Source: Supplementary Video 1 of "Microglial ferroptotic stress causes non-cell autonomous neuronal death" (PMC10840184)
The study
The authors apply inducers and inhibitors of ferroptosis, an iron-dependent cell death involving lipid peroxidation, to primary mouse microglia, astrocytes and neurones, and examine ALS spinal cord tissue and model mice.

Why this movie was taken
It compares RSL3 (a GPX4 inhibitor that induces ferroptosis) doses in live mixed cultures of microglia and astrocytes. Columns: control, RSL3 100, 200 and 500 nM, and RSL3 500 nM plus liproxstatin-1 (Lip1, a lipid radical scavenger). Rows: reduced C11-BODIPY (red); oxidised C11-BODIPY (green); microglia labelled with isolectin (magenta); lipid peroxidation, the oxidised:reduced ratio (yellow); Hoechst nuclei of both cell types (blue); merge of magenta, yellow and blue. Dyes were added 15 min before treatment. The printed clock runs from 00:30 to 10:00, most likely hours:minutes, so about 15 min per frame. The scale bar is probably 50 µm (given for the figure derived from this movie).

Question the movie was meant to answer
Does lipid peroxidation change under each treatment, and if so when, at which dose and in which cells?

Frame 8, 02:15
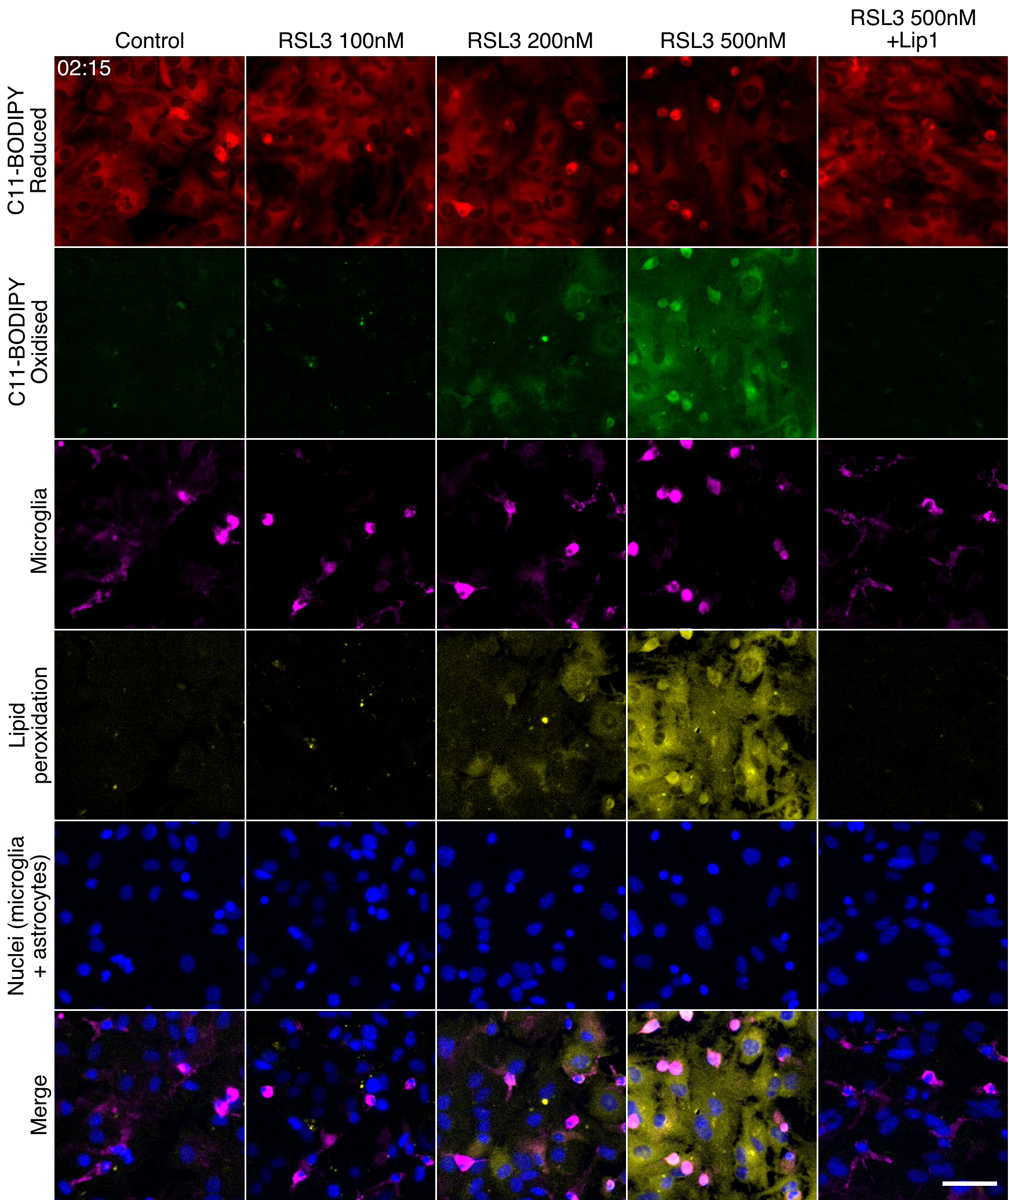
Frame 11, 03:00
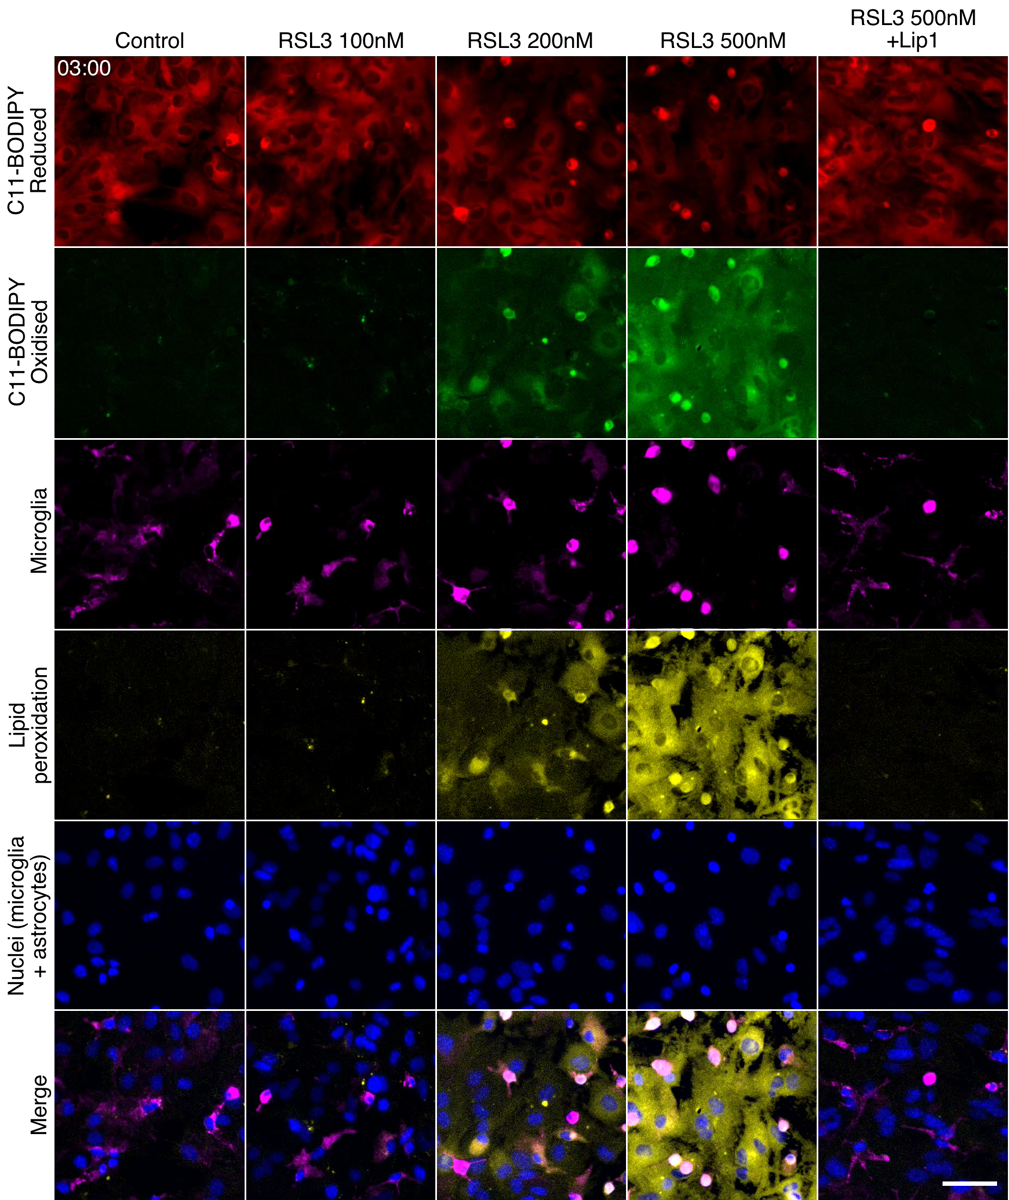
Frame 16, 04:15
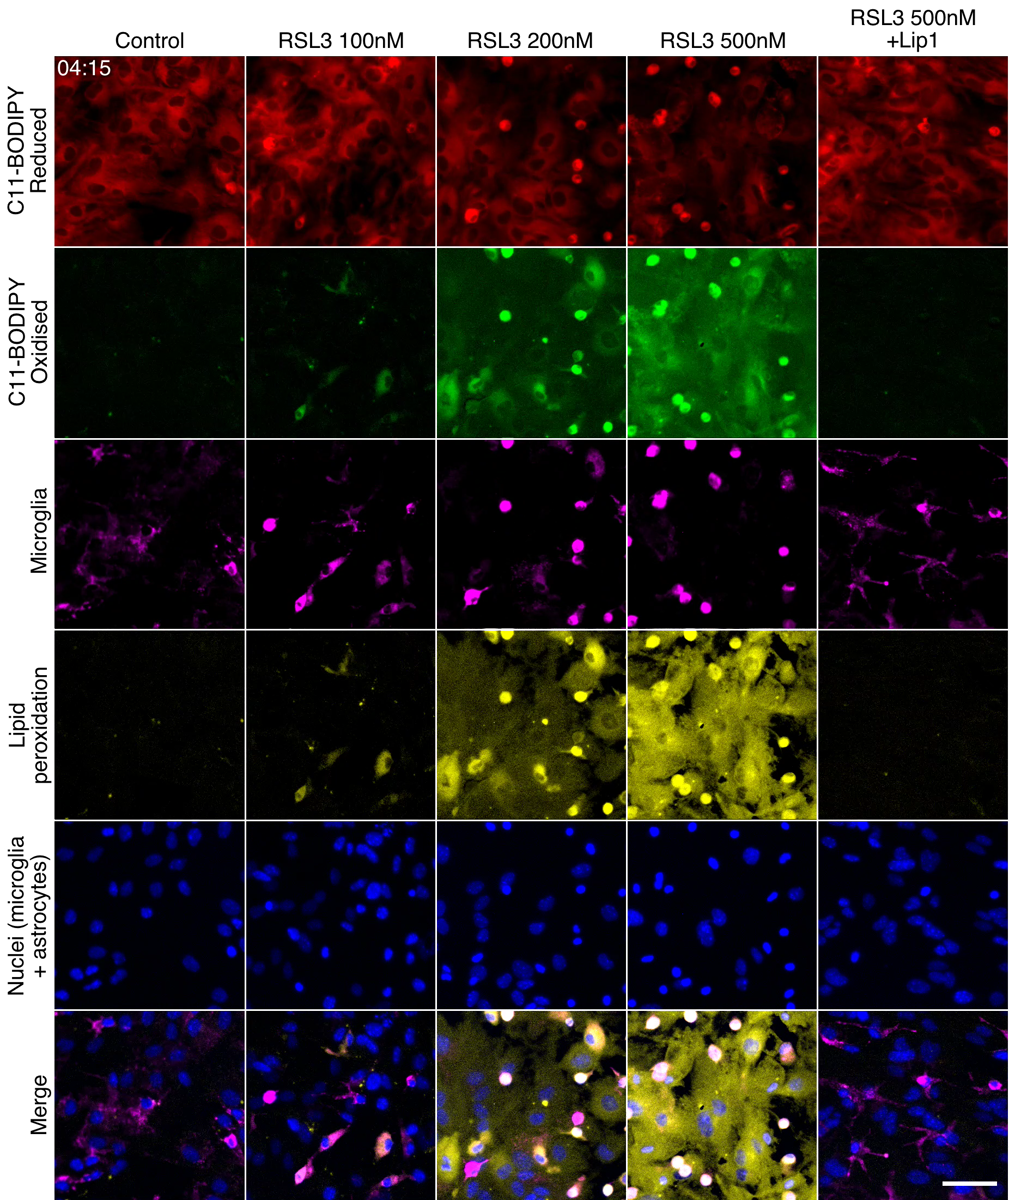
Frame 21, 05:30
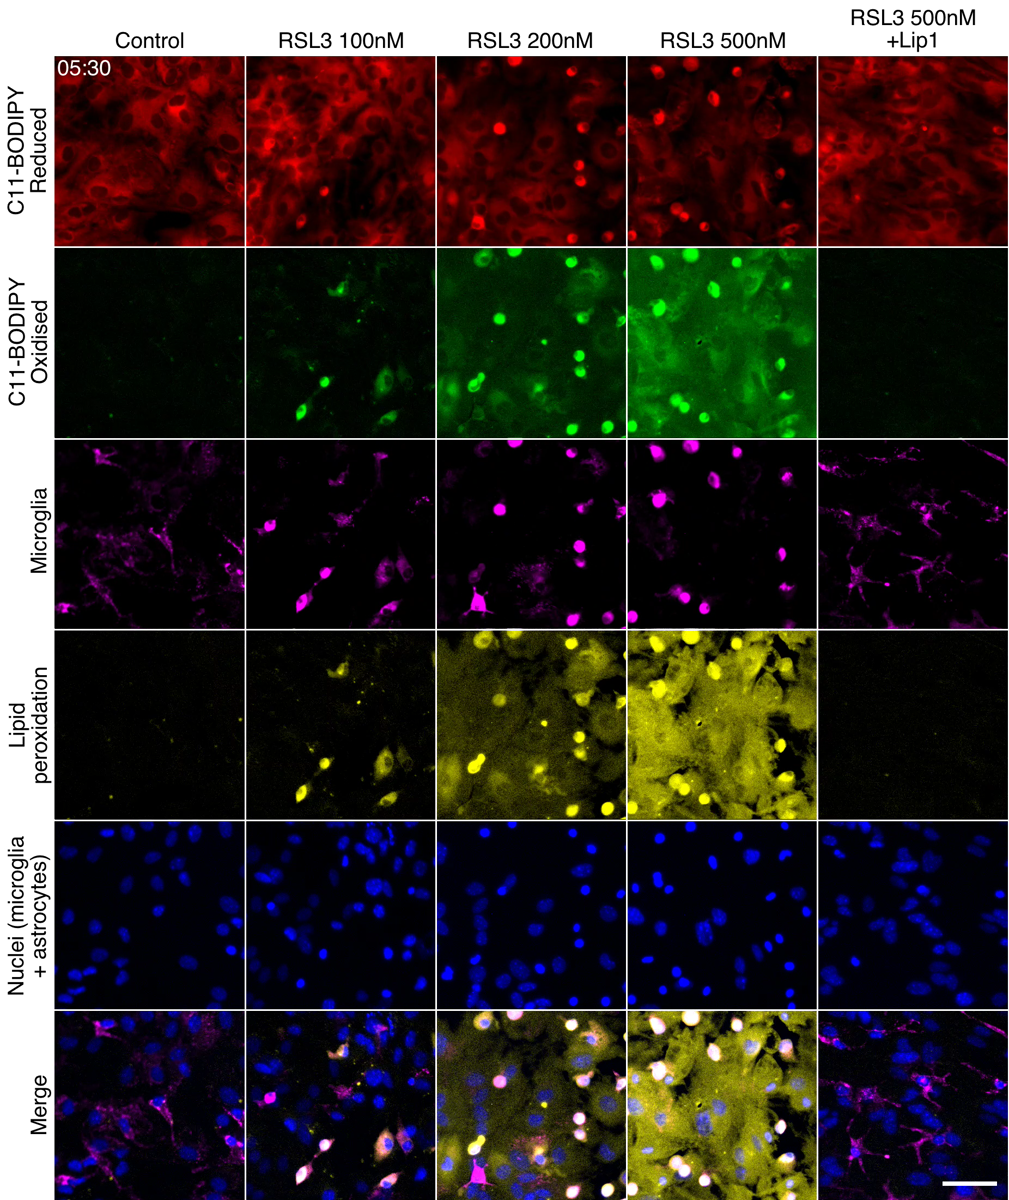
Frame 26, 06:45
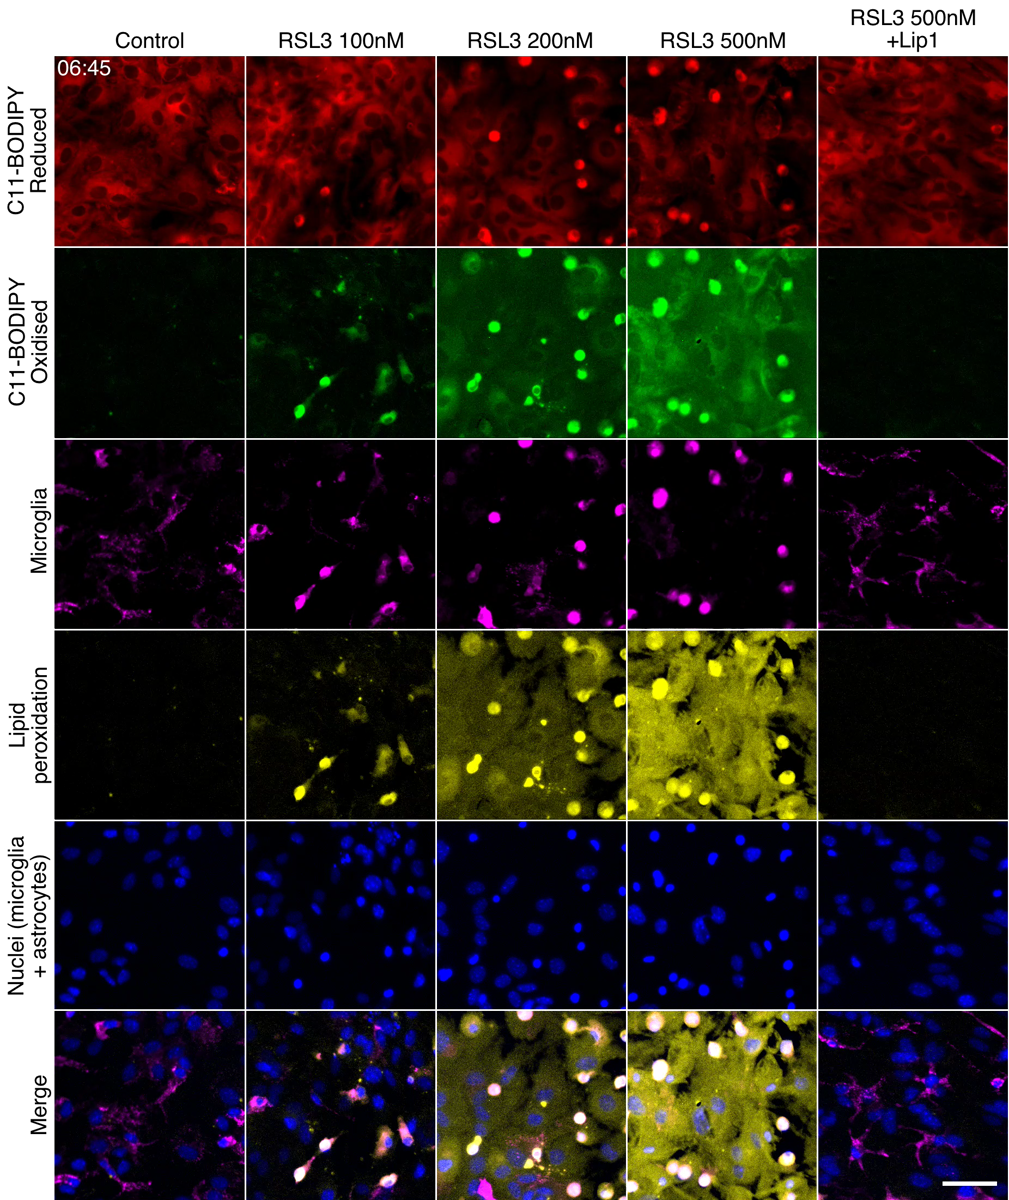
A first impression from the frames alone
One microglial cell resists peroxidation for the whole movie and stays motile among oxidised microglia. Seen: this cell keeps a low oxidised:reduced ratio and much reduced dye. It extends and withdraws a process, moves, and from about 08:30 stays pressed against a rounded neighbour, while most microglia in the field become bright, round and still. A second, initially similar cell fails by about 05:00, so resistance is graded. Inference: the cell may have less labile iron, fewer oxidisable lipids, more FSP1 or vitamin E, or more GPX4; activation state could also matter, since activated microglia resist ferroptosis in other work. A trivial alternative is that its very high dye content buffers the ratio. A stable resistant subset would decide which microglia survive ferroptotic stress.

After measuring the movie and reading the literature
One microglial cell delays drug-induced lipid damage
In one filmed field where a drug oxidised the membrane lipids of nine of ten measured microglial cells, a single strongly labelled, moving cell kept a much weaker damage signal until filming ended at ten hours, but whether it is a lasting resistant type or only very late is unknown.

What cannot be tested comes first: 200 nM RSL3 was filmed in one field, no state or lineage marker was used, and filming stopped at 10:00. A resistant subset is therefore not shown.

What is seen is clear. One strongly isolectin-labelled cell near the lower border was present from the first frame. At 05:30 and again at 08:00 it was the only one of ten measured isolectin-positive objects with a low oxidised fraction. Its oxidised-dye signal was 51 and 58 display units, against 164-246 in the other nine, and a dilated mask gives the same gap. The low ratio is thus not simply excess reduced dye. It is not unoxidised: its signal rose four- to fivefold, to slightly above its surroundings, well above control microglia. It moved at about 16 um/h while oxidised neighbours were nearly still. Contact with a rounded neighbour from 08:30 raised the whole-cell signal, but the rear part stayed near background.

How unusual is it? Six distinct neighbours with measurable onset oxidised between 02:45 and 04:00. A small-sample prediction gives P of 0.006, 0.027 or 0.076 for one such late cell among ten, depending on the spread assumed. The tail of a single distribution is therefore not excluded.

Several results speak against a stable resistant class. None of 11 objects was low at 500 nM. At 100 nM, three of eight were low at 05:30 and none of seven at 08:00, so long delay can end in failure. No other RSL3 movie has a convincing ten-hour resister. The authors report that overnight 300 nM almost completely kills microglia, although 100 nM does not. I also withdraw my earlier 500 nM dye correlation: it vanished after excluding edge pixels and incomplete tracks.

The best explanation, narrowly ahead, is a cell-intrinsic state or lineage difference causing resistance or long delay. That is inferred from known population differences, nearest PMC8557003. Iron, lipids, FSP1, vitamin E and GPX4 remain untested.

The source paper shows this cell unmarked in Fig. 2j and does not discuss it in passages read. Supplementary images, including 6e from this movie, could not be opened; their legends describe fields and means. What is left as new is one live cell that stays low beside failing neighbours. Longer imaging of many 200 nM fields with markers would decide.

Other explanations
1. Late tail of one onset distribution, failure after 10 h (about 37%). For: right-censored; at 100 nM three low cells at f21 became none by f31, including a bright dye-rich one that oxidised at f29-31; 300 nM overnight removes almost all microglia. Prediction from six distinct exact 200 nM onsets (02:45-04:00), for one such cell in 10: P 0.006 with their own spread, 0.027 with the 500 nM spread, 0.076 with the 100 nM spread. Left-censored cells are omitted and the tail shape is assumed, so this rival is not excluded. My earlier 0.003 and smaller values used a normal tail and a duplicated cell and are withdrawn.
2. Not a microglia but another isolectin-binding cell (about 10%). Cannot be tested; soma, processes and migration look microglial.
3. Dye buffering (about 5%). Against: oxidised dye itself is 3-5 times lower than in neighbours, some with equal or more reduced dye. My earlier supporting correlation at 500 nM (rho -0.78) does not hold: after removing the panel edge and incomplete tracks, n=7, rho -0.59, p=0.16 for absolute onset and -0.12, p=0.80 for fraction onset. Withdrawn. A chemical antioxidant effect of excess probe in this one cell is untested.
4. Imaging artefact (about 3%): dilated mask and panel drift checks argue against it.
Low iron, lipid make-up, FSP1, vitamin E and high GPX4 cannot be separated.

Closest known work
Nearest opened: PMC8557003: BV2 and peritoneal macrophages resist RSL3, while BMDM and RAW264.7 are sensitive. Same: myeloid differences in RSL3 resistance, read with C11-BODIPY. Differs: whole populations. What is left as new: one live cell staying low among failing neighbours in the same field.
PMC8156958 (opened): NO blocks 15LOX/PEBP1; it cites Kapralov 2020 (not opened) for iNOS/NO control in macrophages and microglia. Differs: biochemistry and modelling.
PMC9829540 (opened): three microglial subpopulations in tri-culture, one ferroptosis-associated. Differs: transcriptomic, a responding group.
PMC9469838 (opened): microglia are the most sensitive brain cell; 77% vs 68% affected at 2.5 uM in mono- vs tri-culture, so incomplete response is known. Differs: endpoint counts.
PMC9296510 (search opening only): human macrophage resistance, Nrf2/BACH1.

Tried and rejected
Dye correlation at 500 nM: failed on re-test, withdrawn. First tail probabilities: withdrawn. Late conversion of the target: rear part stays near background. Drift and late entry: rejected. Isolectin brightness as predictor: no support. Control-panel edge objects with green 55-74 were separator-line artefacts; gone with a 3 px margin. Second low object at (107,165), f39: unclassified, not counted as a resister. Engulfment of the neighbour: contact seen, uptake not resolvable.

